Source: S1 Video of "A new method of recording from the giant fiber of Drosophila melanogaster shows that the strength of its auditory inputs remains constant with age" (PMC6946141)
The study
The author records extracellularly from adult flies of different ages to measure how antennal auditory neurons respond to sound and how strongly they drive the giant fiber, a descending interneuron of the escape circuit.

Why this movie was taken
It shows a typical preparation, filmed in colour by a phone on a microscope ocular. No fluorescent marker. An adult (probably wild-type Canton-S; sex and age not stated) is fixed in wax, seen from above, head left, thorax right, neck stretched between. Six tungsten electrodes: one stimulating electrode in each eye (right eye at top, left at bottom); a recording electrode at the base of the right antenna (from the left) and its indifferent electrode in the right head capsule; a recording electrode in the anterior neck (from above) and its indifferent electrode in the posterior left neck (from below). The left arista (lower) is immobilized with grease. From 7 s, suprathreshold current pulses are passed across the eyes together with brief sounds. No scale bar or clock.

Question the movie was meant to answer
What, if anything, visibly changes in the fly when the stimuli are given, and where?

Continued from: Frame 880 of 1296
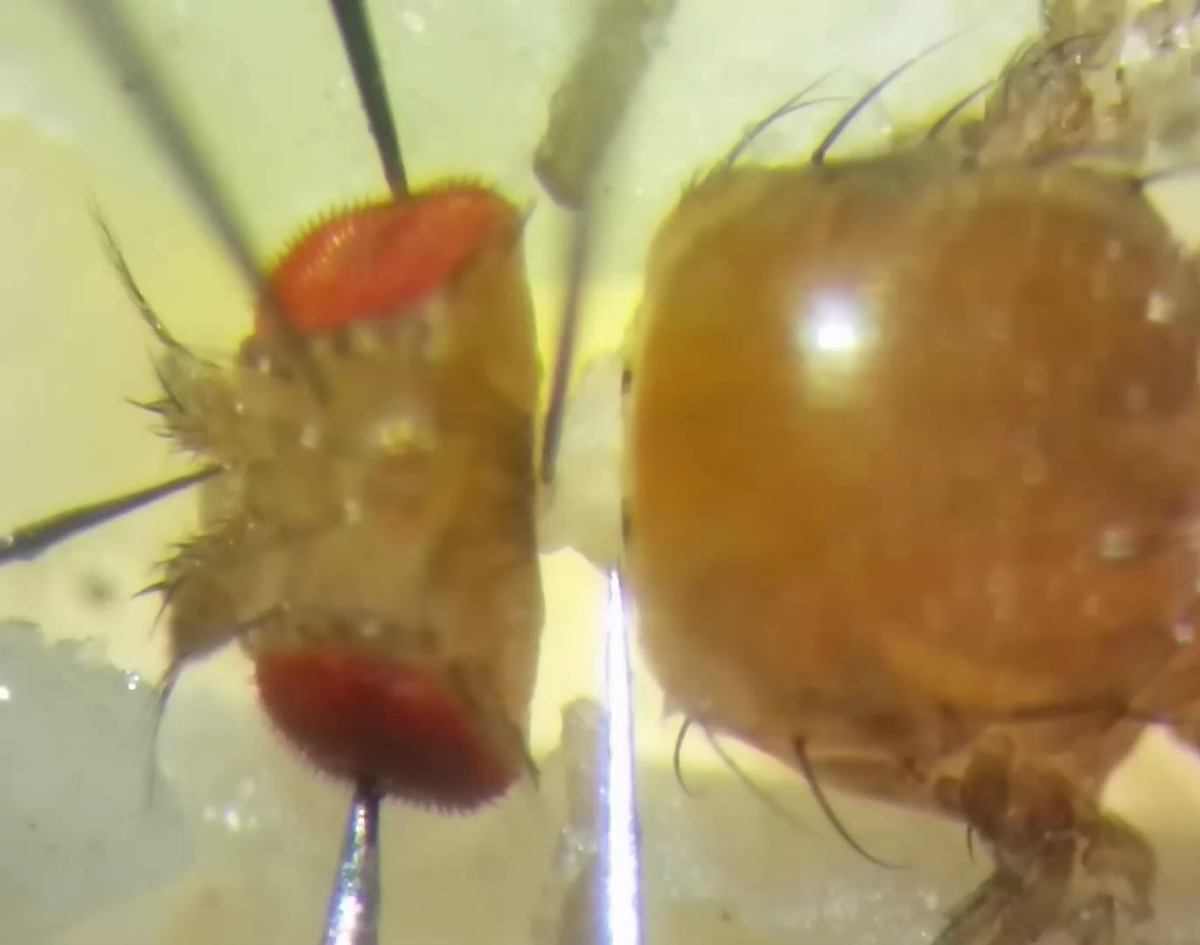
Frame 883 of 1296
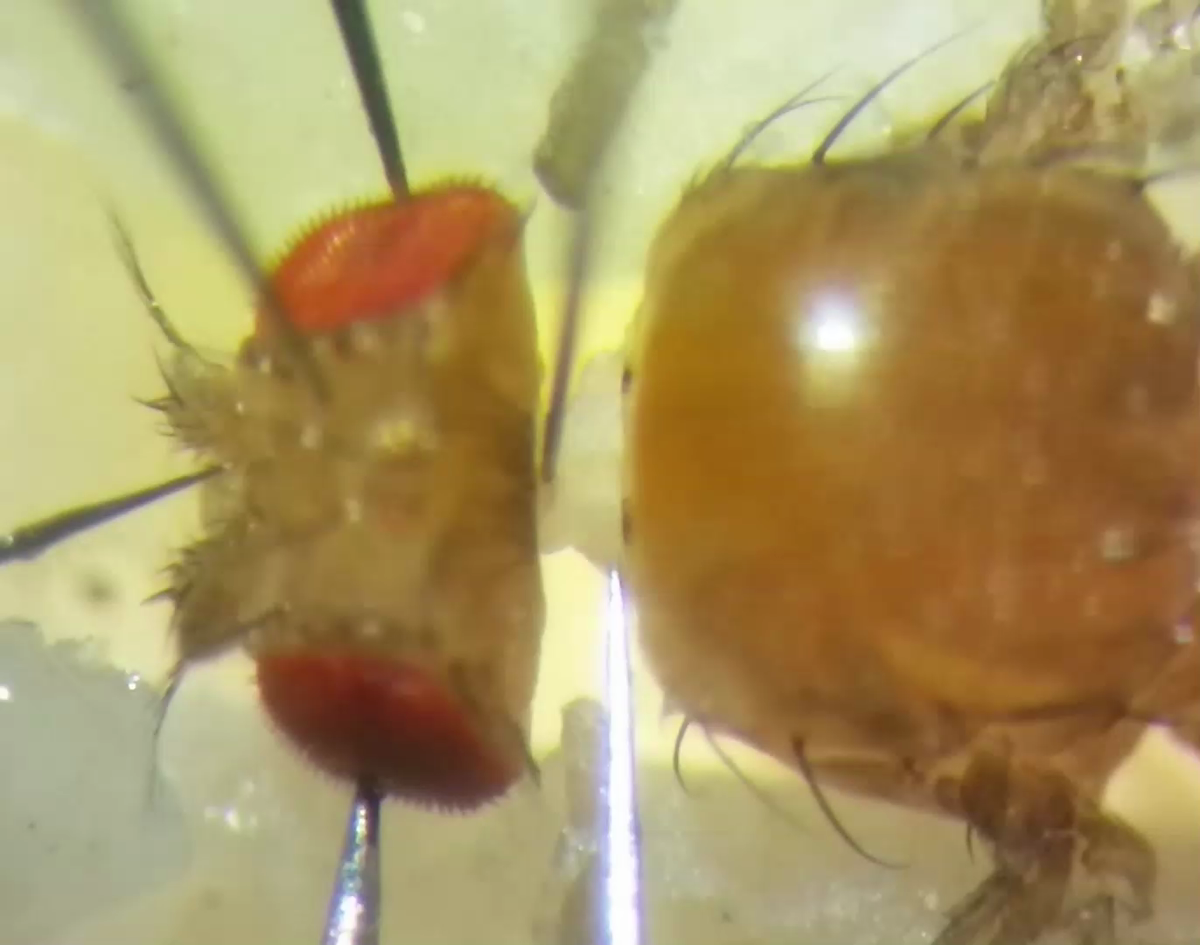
The fly jerks both antennae backward again within three frames, about 0.1 s at 30 frames per second. The second-segment bristles on both sides move toward the head and the right arista swings back with them. The head shifts back only slightly and the antennal electrode's shaft stays put, so neither head movement nor a bumped electrode explains it.

The jerk comes 72 frames after the last time a stimulus was due, and so continues the series that began at frame 229. Antennal muscles are contracting together on the two sides, most likely because each eye pulse recruits their motor neurons or excites the muscles directly. After some 22 s of stimulation the right arista still swings about as far as at the first jerk, so the response has not clearly faded.

The thorax twitches in the same three frames: the left lateral bristles hop forward and the wing base shifts toward the midline, while the wax stays still. This again fits giant fiber output to jump or flight muscles, without proving it.

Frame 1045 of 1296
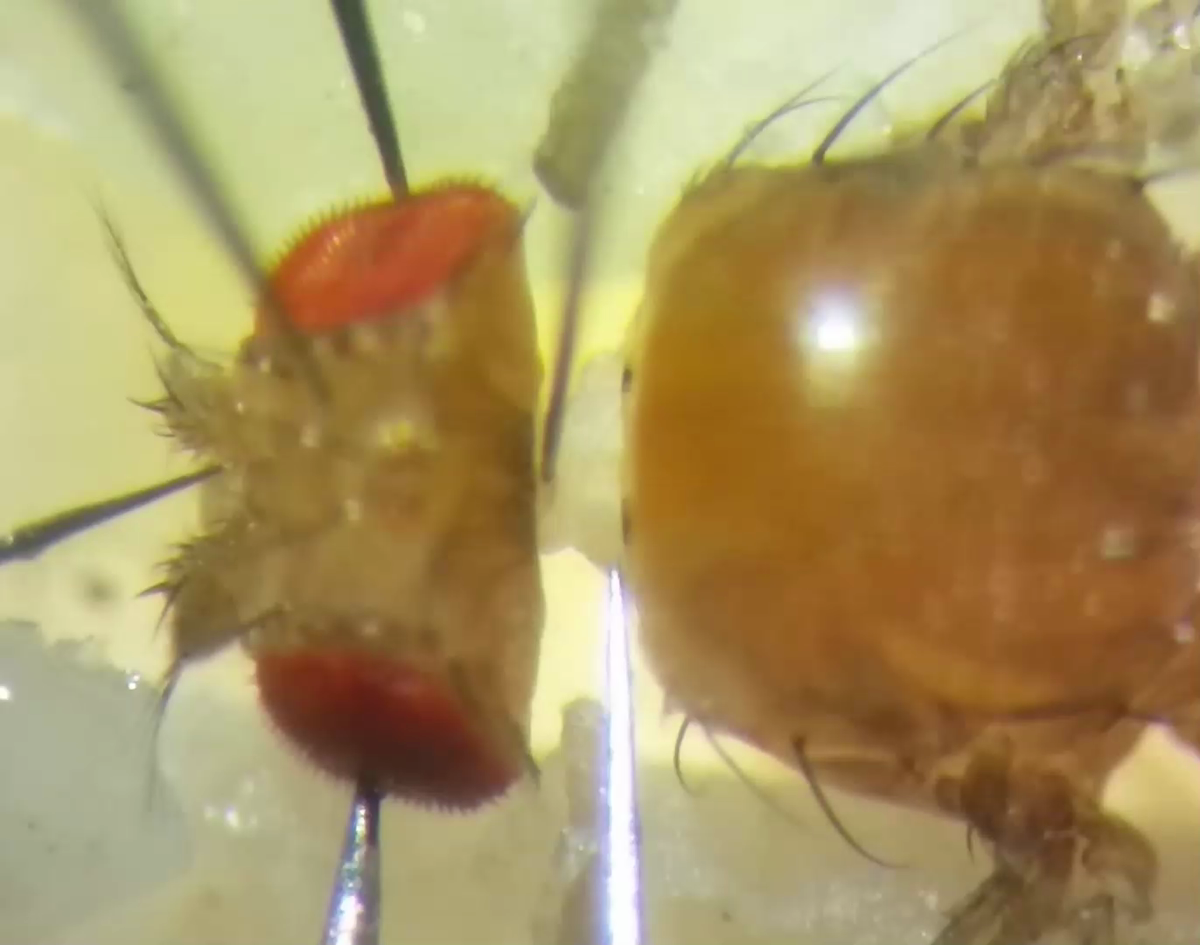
The fly relaxes its antennae after the last jerk and then jerks them backward twice more, at frames 958 and 1030. Each pull-back takes about three frames and involves both sides. Each return is slower: the arista covers about half the way in 6-9 frames (0.2-0.3 s at 30 frames per second) and creeps forward over the next second or two. This fits a brief co-contraction of antennal muscles followed by elastic recoil or opposing muscles. The left antenna moves too, so the grease on its arista does not hold its base.

The jerks remain 72-75 frames apart, as expected if every pulse evokes one.

The thorax again moves with them, clearly at frame 958 and barely at 1030: the left bristles hop forward and the wing base shifts toward the midline. The wing base recovers most of the way within about 0.2 s, whereas the bristles take a second or more, so a quick twitch may be followed by slower changes in tone or by cuticle springing back. Otherwise the head, thorax and leg base hold still.

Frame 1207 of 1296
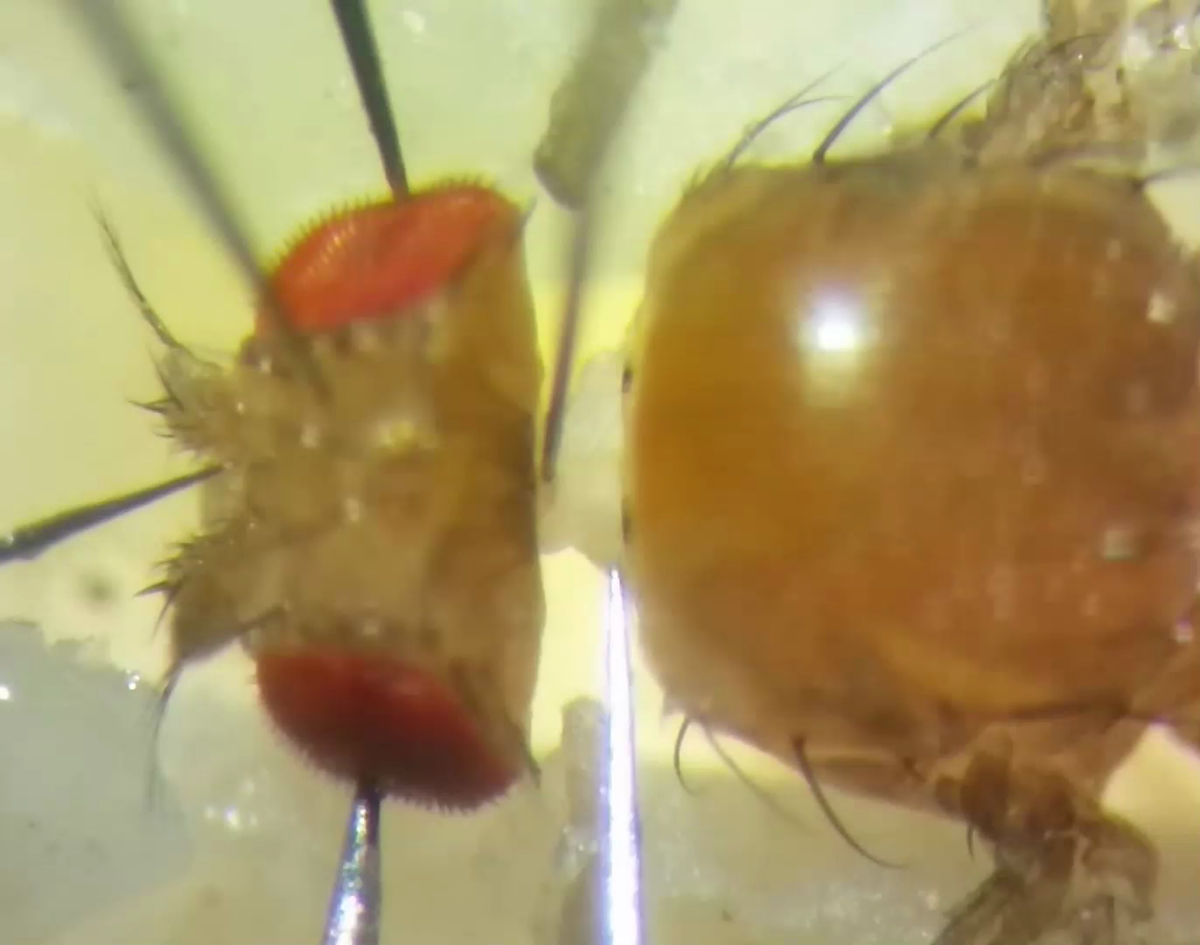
The fly keeps jerking its antennae backward on schedule, at frame 1102 and at frames 1174-1177, each time on both sides and followed by a slower return. The spacing is still about 73 frames, 2.4 s at 30 frames per second. The jerks have neither faded nor drifted in timing since stimulation began, so the pathway from eye current to antennal muscles shows no clear habituation at this rate. That would be expected if the current excites the motor neurons or muscles rather directly, but an unhabituated brain pathway remains possible.

The thorax twitches with both jerks. The left lateral bristles hop forward and the wing base shifts toward the midline within three frames or so, while the wax and the mid-cycle posture stay still. Muscles in the thorax are therefore recruited at the same moments as those in the antennae, which makes the giant fibers a likely route. Video cannot show their spikes, and other descending neurons could carry the same signal.

Between jerks the head, neck and leg base hold almost still.

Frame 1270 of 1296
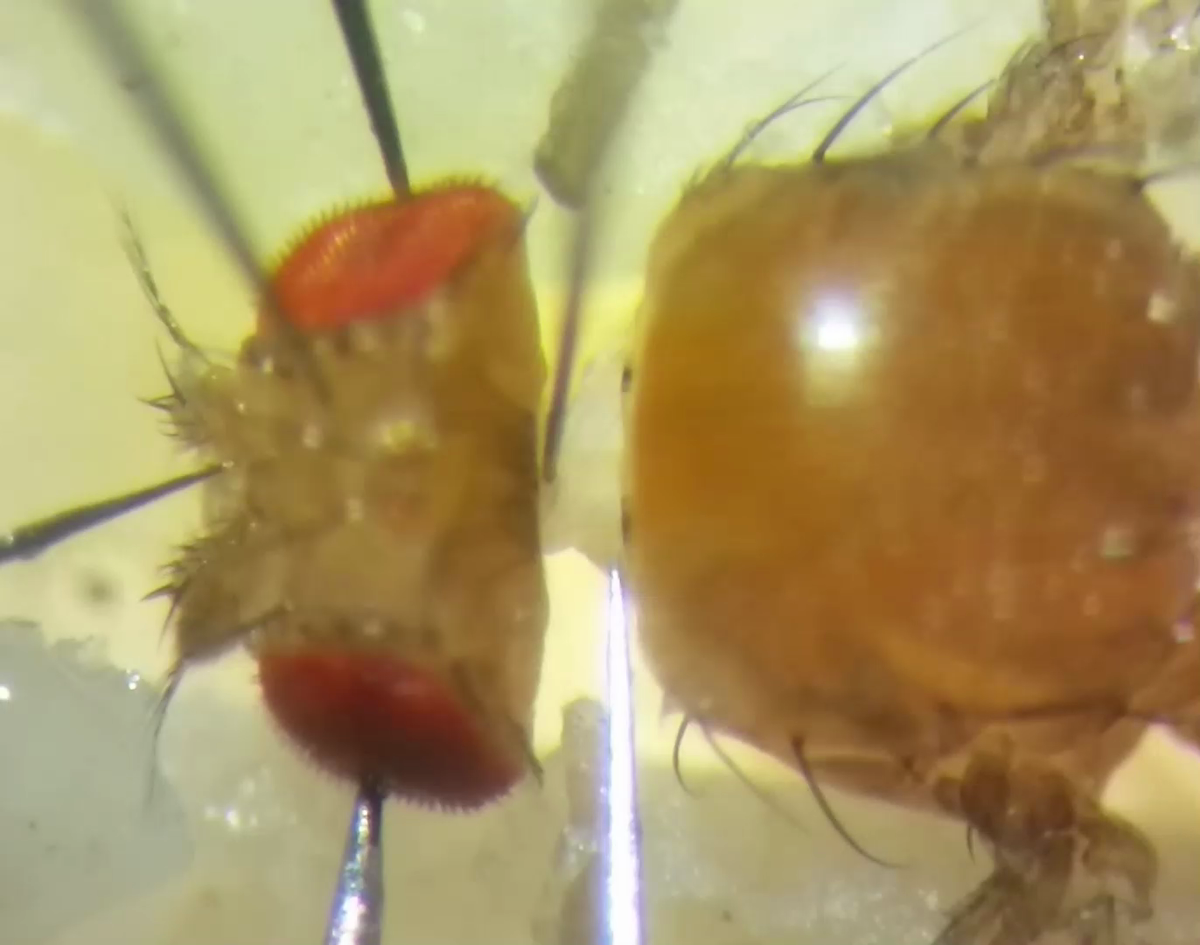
The fly jerks both antennae backward at frame 1249, again about 73 frames after the last, and the left thoracic bristles hop forward and the wing base shifts toward the midline with it. The antennal and thoracic responses therefore still follow the stimulus rhythm.

This time the antennae do not recover. From about frame 1255 they retract further over some 10 frames: the right arista stands more upright and out of focus, and the second segments move back on both sides. The head draws back as well, the left side slightly more than the right, and the left thoracic bristles edge forward. Antennal and neck muscles probably go from a brief contraction to a held one, much as in the two earlier whole-body pulls that followed a jerk, but the thorax takes little part. The head carries some of the antennal shift, and the left eye electrode moves with the eye, so a small mechanical share is possible.

The slow pull builds over a third of a second or more, unlike the three-frame jerk before it, and is probably a separate motor event.

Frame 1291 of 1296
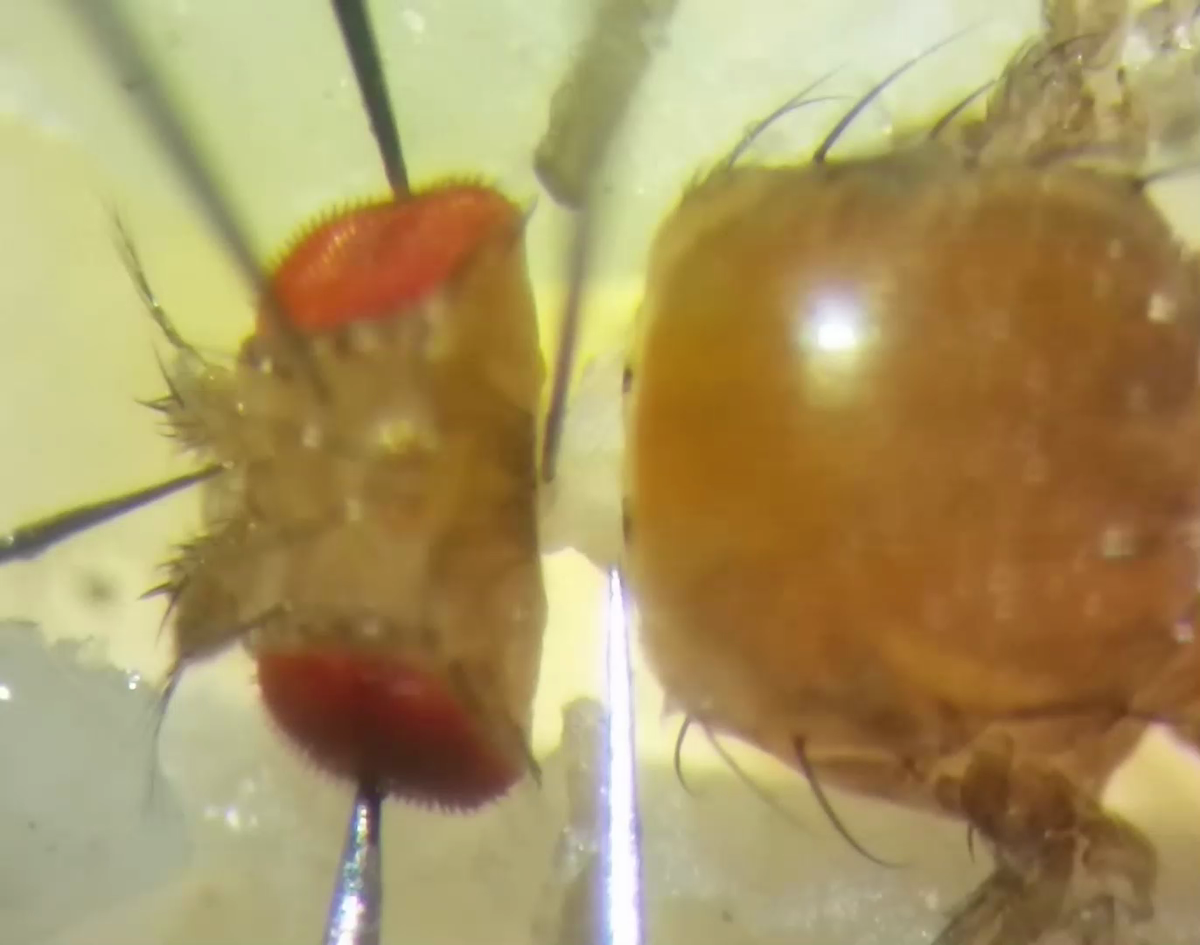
The fly partly undoes its last pull. Both sides of the head edge forward, the left more than the right, and the antennae move forward with it by slightly more than the head does. The right arista swings forward mainly in the last 10 frames or so, and the left thoracic bristles ease back. Neck and antennal muscle tone is probably falling, although the left eye electrode moves with the eye, so a mechanical cause for the head's part remains possible.

No antennal jerk and no thoracic twitch occur, and none is expected: the last jerk was about 1.4 s ago at 30 frames per second and the jerks have been about 2.4 s apart. Across the movie so far, the clearest response is therefore the repeated fast jerk of both antennae, accompanied by a much smaller twitch of the thorax. Their regular timing ties them to the stimuli, even though no pulse is visible. The slow pulls of head, thorax and antennae follow some jerks but not all. Giant fiber and auditory spikes cannot be seen here and need the electrode recordings.

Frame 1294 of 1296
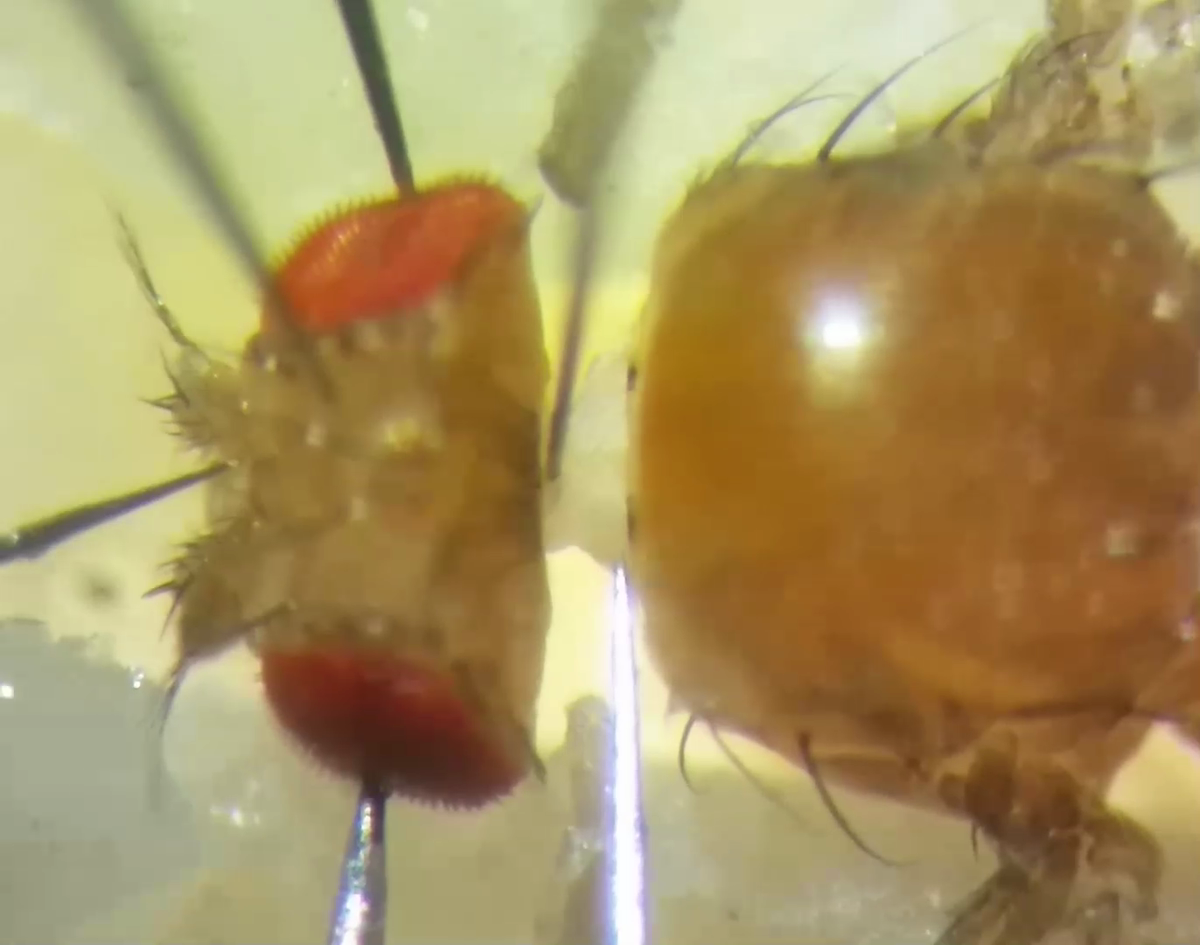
The fly itself does not visibly change in these last three frames (about 0.1 s at 30 frames per second). Head, antennae, neck, thorax, leg base, electrodes and surrounding wax all shift together by about the same small amount, so the phone or the whole preparation moved, not the muscles. There is no antennal jerk, head turn or thoracic twitch, and none is due yet at the rhythm of the earlier jerks.

The antennal and neck muscles have probably stayed at the tone reached in the last interval. This shared shift differs from the repeated antennal jerks, in which the antennae moved against an almost still head, and from the thoracic twitches, in which the bristles and wing base moved in different directions while the wax stayed still. It therefore does not weaken the reading of those as muscle contractions. It does call for caution about any single small head or thorax drift. Giant fiber and auditory activity cannot be read from these frames.

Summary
In this fly's escape circuit, sound rotates the third antennal segment and excites Johnston's organ neurons. From other work, some of these drive the giant fibers, which descend through the neck to recruit jump and flight muscles, and strong current across the eyes fires the giant fibers directly [PMC4833477].

Times assume 30 frames per second. The fly rests through the baseline, apart from slight shifts of the antennae. From 7.6 s both antennae jerk backward within about 0.1 s, roughly every 73 frames (2.4 s), and return more slowly. Thirteen jerks are visible up to 41.6 s. Twice, when a jerk is due (14.8 and 27 s), the antennae are already held back and no backward jerk shows. With each jerk the thorax makes a much smaller movement: the left bristles hop forward and the wing base shifts toward the midline. Two slower whole-body pulls (about 13-15 s and 23-27 s) retract head and antennae and bring the thorax forward; antennae and head retract again near 42 s.

Antennal muscles in the first segment probably contract in the jerks, since the second segments move [PMC12669834].

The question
The movie answers this well. The visible response is a fast backward jerk of both antennae, with a small simultaneous twitch of the thorax and wing base (frames 229, 301, 373, 520, 592, 664, 739, 883, 958, 1030, 1102, 1174-1177 and 1249). No such jerk occurs in the baseline, the timing is regular from just after the stated onset at 7 s, and the wax stays still, so the stimuli are very probably the cause. Current and sound cannot be separated, because no pulse is marked, but sound alone should not move the second segments. The thoracic twitch fits giant fiber output; spikes are not visible and other descending neurons could contribute. The slow pulls (about 382-450 and 697-840) begin between stimulus times. Frames 1291-1294 show a shared shift of the preparation.

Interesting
1. The antennae jerk at nearly every stimulus time without fading over about 34 s, and the left one moves despite grease on its arista. I am confident of the movement, less of its route: the current may excite the muscles, their motor neurons or a brain pathway. Silencing antennal motor neurons, varying the current and presenting sound alone would separate these. The movement could also disturb the antennal recording.

2. The thorax twitches with the antennae. The wing base recovers mostly within about 0.2 s, but the bristles take a second or more. Quick giant fiber-driven contraction followed by slower leg or body-wall tone would explain this; neurons coupled to the giant fiber also reach leg regions [PMC6325540]. I am fairly sure of the twitch, which is small, and unsure of the cause. High-speed video with muscle recordings and silenced giant fibers would test it.

3. Both whole-body pulls let go rapidly when a stimulus was due (frames 445 and 811), although the first had already begun to relax. A pulse may interrupt ongoing motor activity, but two cases could be chance. Giving pulses at random times during such pulls would show.

